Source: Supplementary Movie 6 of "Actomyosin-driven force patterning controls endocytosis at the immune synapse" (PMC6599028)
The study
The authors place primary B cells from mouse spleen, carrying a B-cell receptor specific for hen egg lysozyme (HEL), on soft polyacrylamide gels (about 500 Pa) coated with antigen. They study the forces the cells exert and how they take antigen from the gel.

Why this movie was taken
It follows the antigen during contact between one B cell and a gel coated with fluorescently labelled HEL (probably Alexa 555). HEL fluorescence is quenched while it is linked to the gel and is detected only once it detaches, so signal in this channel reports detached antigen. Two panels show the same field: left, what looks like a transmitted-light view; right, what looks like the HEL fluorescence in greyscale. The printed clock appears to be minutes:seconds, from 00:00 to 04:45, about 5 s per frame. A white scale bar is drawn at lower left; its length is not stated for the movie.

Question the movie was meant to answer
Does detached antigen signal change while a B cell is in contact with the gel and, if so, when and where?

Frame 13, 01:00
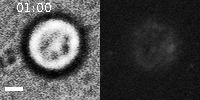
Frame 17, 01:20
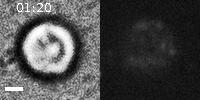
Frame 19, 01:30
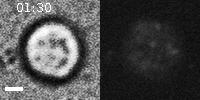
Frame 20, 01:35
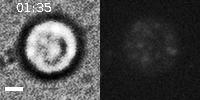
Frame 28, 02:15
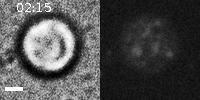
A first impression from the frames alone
The HEL-positive zone seems to widen while the cell body does not. Seen in frames: at 01:00 detached HEL forms a ring well inside the outline, spanning by eye about four-fifths of the body's width. By about 02:15-03:00 a haze with a fairly clear border reaches the body's edge and perhaps slightly into the dark halo, while the body stays about the same width. Inference: the notes say the cell never clearly spreads, but they judge this from the tall body. The basal contact, or the membrane area carrying freed HEL, may be growing unseen beneath it, which would be cryptic spreading. The main rival is brightness: as total signal rises, a dim edge becomes visible that was always there. Defocused HEL higher on the cell could also widen the disc.

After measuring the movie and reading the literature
The antigen disc mostly brightens, barely widens
In this one cell, the glowing patch of freed antigen seems to spread mainly because it gets brighter; with brightness corrected, its edge moves out by less than two pixels (roughly 0.2 micrometres) early on and then stays put, so hidden spreading of the cell is not shown.

Said first: true contact area cannot be tested here, because the movie has no membrane or interference-reflection channel, and everything below is one cell in one movie.

A B cell lands on a soft gel whose lysozyme antigen lights up only when pulled free. The first reader saw the lit zone widen from a ring inside the cell to a haze past its edge while the body kept its width, and suggested hidden spreading.

The body part is right: its bright-edge radius stays at 25.4-25.8 px. The widening is mostly not growth. At a fixed grey level the disc grows from 27 to 32 px. Relative to its own brightness, it goes from 25.8 px (frames 10-12) to 27.7 px (22-24) and then holds at 27.2-27.9. Dimming late frames to early brightness removes about three-quarters to four-fifths of the gain at fixed thresholds but leaves the normalised radius at 27.6; shrinking them by a tenth reads 25.6, so the test can see such a change. The early 'ring inside the outline' is a crest near 17-19 px; the outer edge then is already near 25.5 px.

What remains is a step of under 2 px, about 0.2 um if the stated 108 nm pixel applies, between about 00:55 and 01:45. Allowing for choice of window and autocorrelation, it has p = 0.03. Afterwards radius follows neither time nor brightness.

Its cause is open. A spot outside the cell brightens from 7 to 40 grey and tends to narrow, hinting at focus drift. Against simple blur, an edge-only fit sharpens across the step (6.5 to 4.7 px), and background texture shows no trend. Antigen freed off-centre and then filling a fixed contact would also fit. So would slight real growth, although frames at 20-40 s read, if anything, wider than those just after (27.05 +/- 0.44 against 26.07 +/- 0.28).

The one other antigen movie shows a settled cell with flat footprints; it cannot test landing.

The paper reports no spreading on these gels and quantifies extraction by intensity; its displacement flux begins slightly outward (Fig. 1i). On fluid bilayers splenic B cells spread within a minute and then contract (PMC10715734), so early spreading would be a familiar event. Verdict: largely a brightness effect plus a small unexplained step; hidden spreading is not supported.

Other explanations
All concern the residual step in this one cell; shares are judgements.
1. Focus change or out-of-focus HEL on the flanks (about 35%). For: a HEL spot outside the cell brightens from 7 to 40 grey and tends to narrow (sigma about 2.1 to 1.7, noisy); blurring frames 10-15 moves r50 from 26.0 to 26.5 (sigma 2), 27.1 (4), 27.5 (5); the authors state a poor point spread function in these gels. Against: blur would make the edge softer, but an edge-only fit shows it getting SHARPER across the step (width 6.5 px in frames 10-15, 4.7 in 19-21, then 4.9-5.3). The full-disc fit shows little change there (4.5 to 5). Pure blur is thus disfavoured; a shift of focal plane is still possible. Background texture shows no clear trend after frame 10.
2. Real, slight contact growth in the first 2 min (about 30%; below 10% for the larger, continuing spread). For: step of 13-15% in area; edge-only fit radius 22.9 to 27.3 (poorly constrained early); Fig. 1i flux starts slightly outward; splenic B cells on bilayers spread within 0-1 min (PMC10715734). Against: frames 5-9 are, if anything, wider than 10-15; step near the diffraction limit; no membrane marker; paper reports no spreading on gels.
3. HEL first freed off-centre in a fixed contact, then filling it (about 25%). For: early HEL centre is right of the body centre (54.2 against 52.3 at frame 3), and the early averaged edge is soft, as for an irregular patch. Against: re-centring on HEL leaves the step (25.6 to 27.6); sector radii are too coarse (1 px) to decide.
4. Chance or tracking error (about 10%): p = 0.03 any-window; centring choice does not matter.

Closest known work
Nearest: PMC10715734 (opened, passages): splenic B cells on Fab' bilayers; IRM contact area rises at 0-1 min and falls after 1.5 min. Same cell type and time scale; differs in fluid substrate, true contact measure, and a contraction that is not seen here. What is left as new is only a 6-7% early step in the radius of a detached-antigen disc on a soft gel, cause unknown, n = 1.
PMC6599028 (source, opened): same assay; no spreading on gels; HEL width not measured.
PMC6917489 (opened, passages): extraction at actin foci after initial spreading on membrane sheets.
PMC5536945 (opened, passages): contact-interface size on soft and stiff antigen substrates (2.6 and 22.1 kPa); no detached-antigen time course in the passages read.
PMC9389945 (opened, passages): review citing the source and its JoVE protocol; nothing on width.

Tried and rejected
A full-disc robust fit gave radius 26.3, 27.3, then 25.3 (apparent contraction); set aside because clusters inflate edge width and pull the radius in, and shell-normalised radius shows no contraction. Normalising to the 7-19 px interior gave the same late narrowing. The line-scan body width failed in frames 52-58 (W 40), where debris touches a fading halo. One script crashed. Blur as the main cause of the step was favoured at first and weakened by the edge-only fit. The claim that the disc was already as wide at 20-40 s was weakened by its large error. Movie 5's myosin outline grows over 10-29 min (25 to 35 px): other marker, time scale and changing focus, so not counted.

